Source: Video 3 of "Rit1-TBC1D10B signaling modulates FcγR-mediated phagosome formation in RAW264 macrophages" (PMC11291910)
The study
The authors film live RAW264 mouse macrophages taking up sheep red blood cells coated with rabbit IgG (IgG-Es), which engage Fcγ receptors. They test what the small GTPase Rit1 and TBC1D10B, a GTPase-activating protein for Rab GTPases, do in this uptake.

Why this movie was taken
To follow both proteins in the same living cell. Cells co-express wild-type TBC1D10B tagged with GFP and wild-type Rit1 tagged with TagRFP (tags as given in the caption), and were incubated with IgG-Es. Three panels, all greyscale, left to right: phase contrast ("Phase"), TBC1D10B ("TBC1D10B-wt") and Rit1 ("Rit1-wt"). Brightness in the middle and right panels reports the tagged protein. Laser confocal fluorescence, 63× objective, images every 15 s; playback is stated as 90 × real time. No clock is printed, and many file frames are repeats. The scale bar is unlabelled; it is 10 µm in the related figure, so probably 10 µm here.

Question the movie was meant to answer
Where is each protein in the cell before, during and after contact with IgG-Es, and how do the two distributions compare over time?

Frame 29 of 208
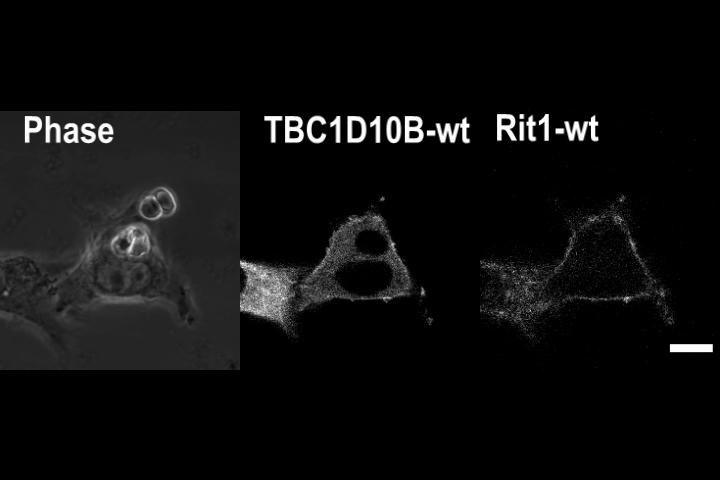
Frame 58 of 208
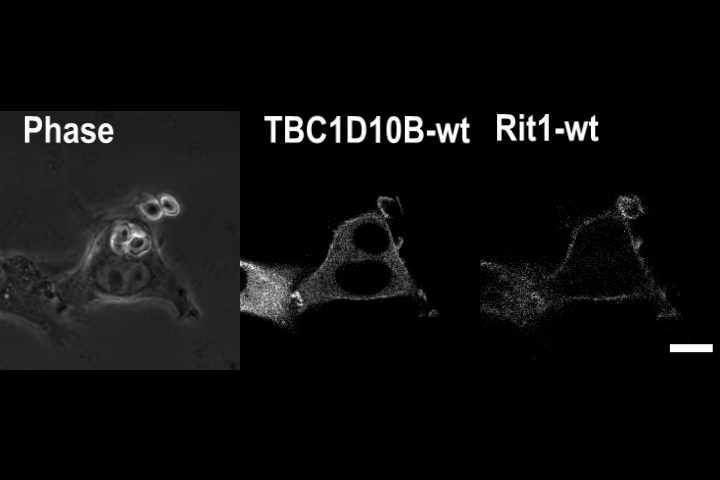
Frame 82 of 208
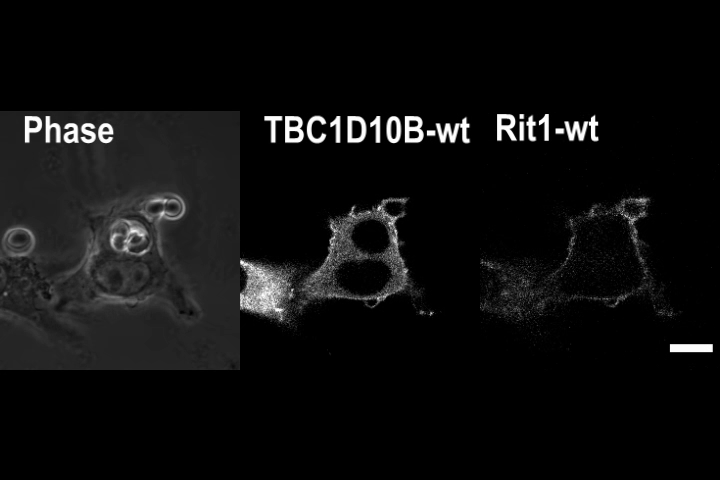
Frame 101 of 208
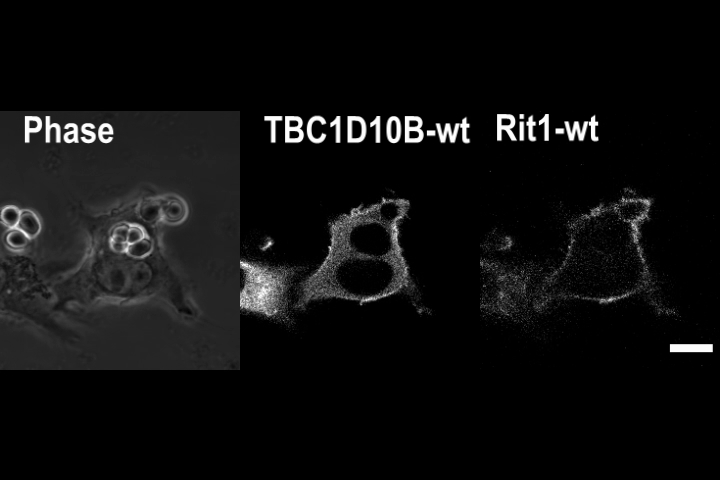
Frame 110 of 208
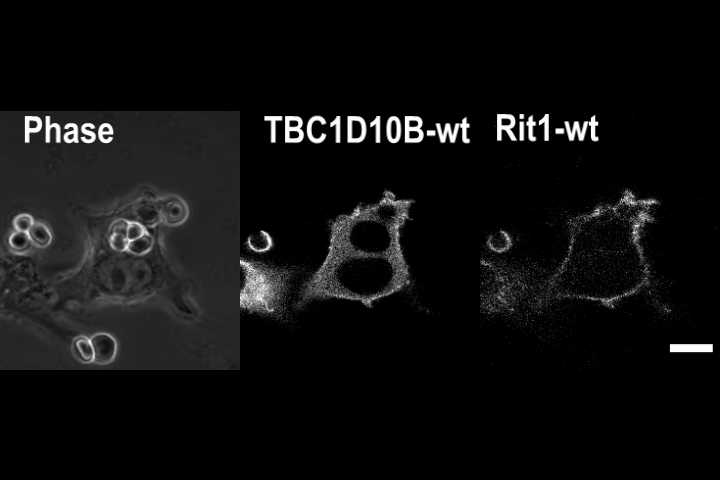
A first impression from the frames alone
Successive erythrocytes enter one shared void instead of remaining in separate phagosomes. Two voids join by about frame 12-24. The voids of the nearer and later the farther erythrocyte then become continuous with the enlarged one. In phase the packed erythrocytes keep bright borders, and the void never gains a visible inner rim of TBC1D10B or Rit1. Each partition thins within minutes of uptake, which is early for phagosome fusion, so a deep common pocket still open to the outside is also plausible. Upward drift of the section could contribute to the growth.

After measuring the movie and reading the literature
New meals join one shared internal compartment
In one filmed mouse macrophage, two of two newly swallowed red blood cells first sat in their own pocket and then, nominally within about two minutes of being enclosed, lost the visible wall between them and a larger compartment already holding earlier red cells; whether the membranes truly fused was not tested.

A macrophage that swallows several particles can keep each in its own phagosome or pool them. Here cytosolic TBC1D10B serves as a negative stain: nucleus and phagosomes are dark voids, and cytosol between two voids is a bright wall.

The deciding tests for fusion, a membrane marker, a content dye and z-stacks, do not exist for this movie and could not be run. What follows is loss of resolvable cytosol.

That loss is real in 2 of 2 erythrocytes followed from enclosure, in one cell of one movie; a third joining is already in progress at frame 1. Each erythrocyte first sits in its own void. The wall to the large void falls from 0.82 to 0.02 of cytosol between frames 96 and 129 for the first, and from 0.75 to 0.01 between 158 and 177 for the second. The wall between the large void and the nucleus holds at 0.50-0.90 throughout, so focus drift or fading is not the cause. In this plane, each void is closed off from the outside (0.87 and 0.81) before the inner wall is lost, which argues against the first reader's open pocket. The nominal delay is 75-135 s, depending on criterion. Fig 9 labels frame 110 as 10.5 min where 15 s steps give 5.75 min, so the first delay is less secure.

Several measurements go against simple fusion of sealed compartments. The first wall thins gradually, starting at closure. The second rebounds once and keeps 0.05-0.12 by a stricter profile. Blacks are clipped, hiding weak signal. The main void's outer wall dips to 0.33 at frame 201, unexplained. Phase-bright junctions overlap the void equally before and after joining, so they do not help. In V1 an erythrocyte void and a neighbouring vacuole never join; V2 cannot be scored.

The void also grows 73% between frames 24 and 96 with the nucleus unchanged and no in-plane joining; phase suggests earlier erythrocytes settling into focus.

I favour fusion (about 52%), helped by the smoothing of the outline after each joining, over tight apposition (33%), an open pocket (10%) and drift (4%). No role of TBC1D10B or Rit1 was tested.

Fig 9 shows two voids becoming one, without comment; passages of the text and review file do not mention joining. The nearest paper opened shows two-yeast phagosomes in Dictyostelium. What may be left as new is the order and nominal timing in two events.

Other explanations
(1) Tight apposition of separate phagosomes, with cytosol below resolution or below the clipped black level: about 33%. For: gradual thinning of A, rebound and residue of B, bright phase lines between erythrocytes (packing also gives these), no membrane label. Against: outline becomes smooth; strict profile for A reaches 0.00-0.01 (weakened by clipping). (2) Deep common pocket open to the outside: about 10%. For: one plane, no dye; after joining, the main void's ridge to the outside dips to 0.53 (196) and 0.33 (201), and the void opens to the exterior at the segmentation threshold at 201; I have no verified cause for this dip. It recovers to 0.64 at 206. Against: before joining, each void is ringed at 0.82-1.04 (A, 101-120) and 0.67-0.81 (B, 144-163). (3) Section drift as the whole cause: about 4%. Against: nucleus area rises only about 13-15% and its wall is unchanged; drift may contribute to the early growth. (4) Noise or a splice as cause of the joinings: about 1%. No single step creates A; B's main drop (0.51 to 0.06) is one step without an unusual frame change.

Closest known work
Nearest opened: PMC2796722 (passages), Dictyostelium live imaging with phagosomes each holding two yeast. Same: several particles in one phagosome. Different: host, prey, and the passages read show endosomes fusing with phagosomes, not two phagosomes joining. PMC13143211 (passages): Dictyostelium macropinosomes fuse with each other and with phagosomes; different pair of organelles. PMC3335809 (opened, keyword passage only): Rab20, RAW264, IgG erythrocytes; no joining in the passage returned. PMC12377716 (passages): coalescence of phagosomes with late endosomes and lysosomes. Seen only in search lists, not opened: PMC4004979, PMC5586347, PMC3485219, PMC7946854. That phagosomes can fuse with each other is established knowledge that I did not retrieve. Left as possibly new: the order and nominal delay (closure, then wall loss) for IgG erythrocytes in 2 events of one RAW264 cell.

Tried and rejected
Section drift as full cause (nucleus size and nucleus wall as controls; rejected). Open pocket (unlikely in plane before joining; not excluded above or below, and the unexplained dip at 196-201 keeps it alive). Growth from 24 to 96 as in-plane fusion (no wall lost then). Phase-bright junctions as proof of shared fluid (same 58-79% before and after; rejected). V1 and V2 as repeats (none). Area segmentation failed at frames 5, 10 and 101 (void merged with nucleus) and 201 (void opened to the outside); those areas were not used, but the 201 opening is reported as evidence against sealing. A link to raised TBC1D10B: no comparison cell, dropped.

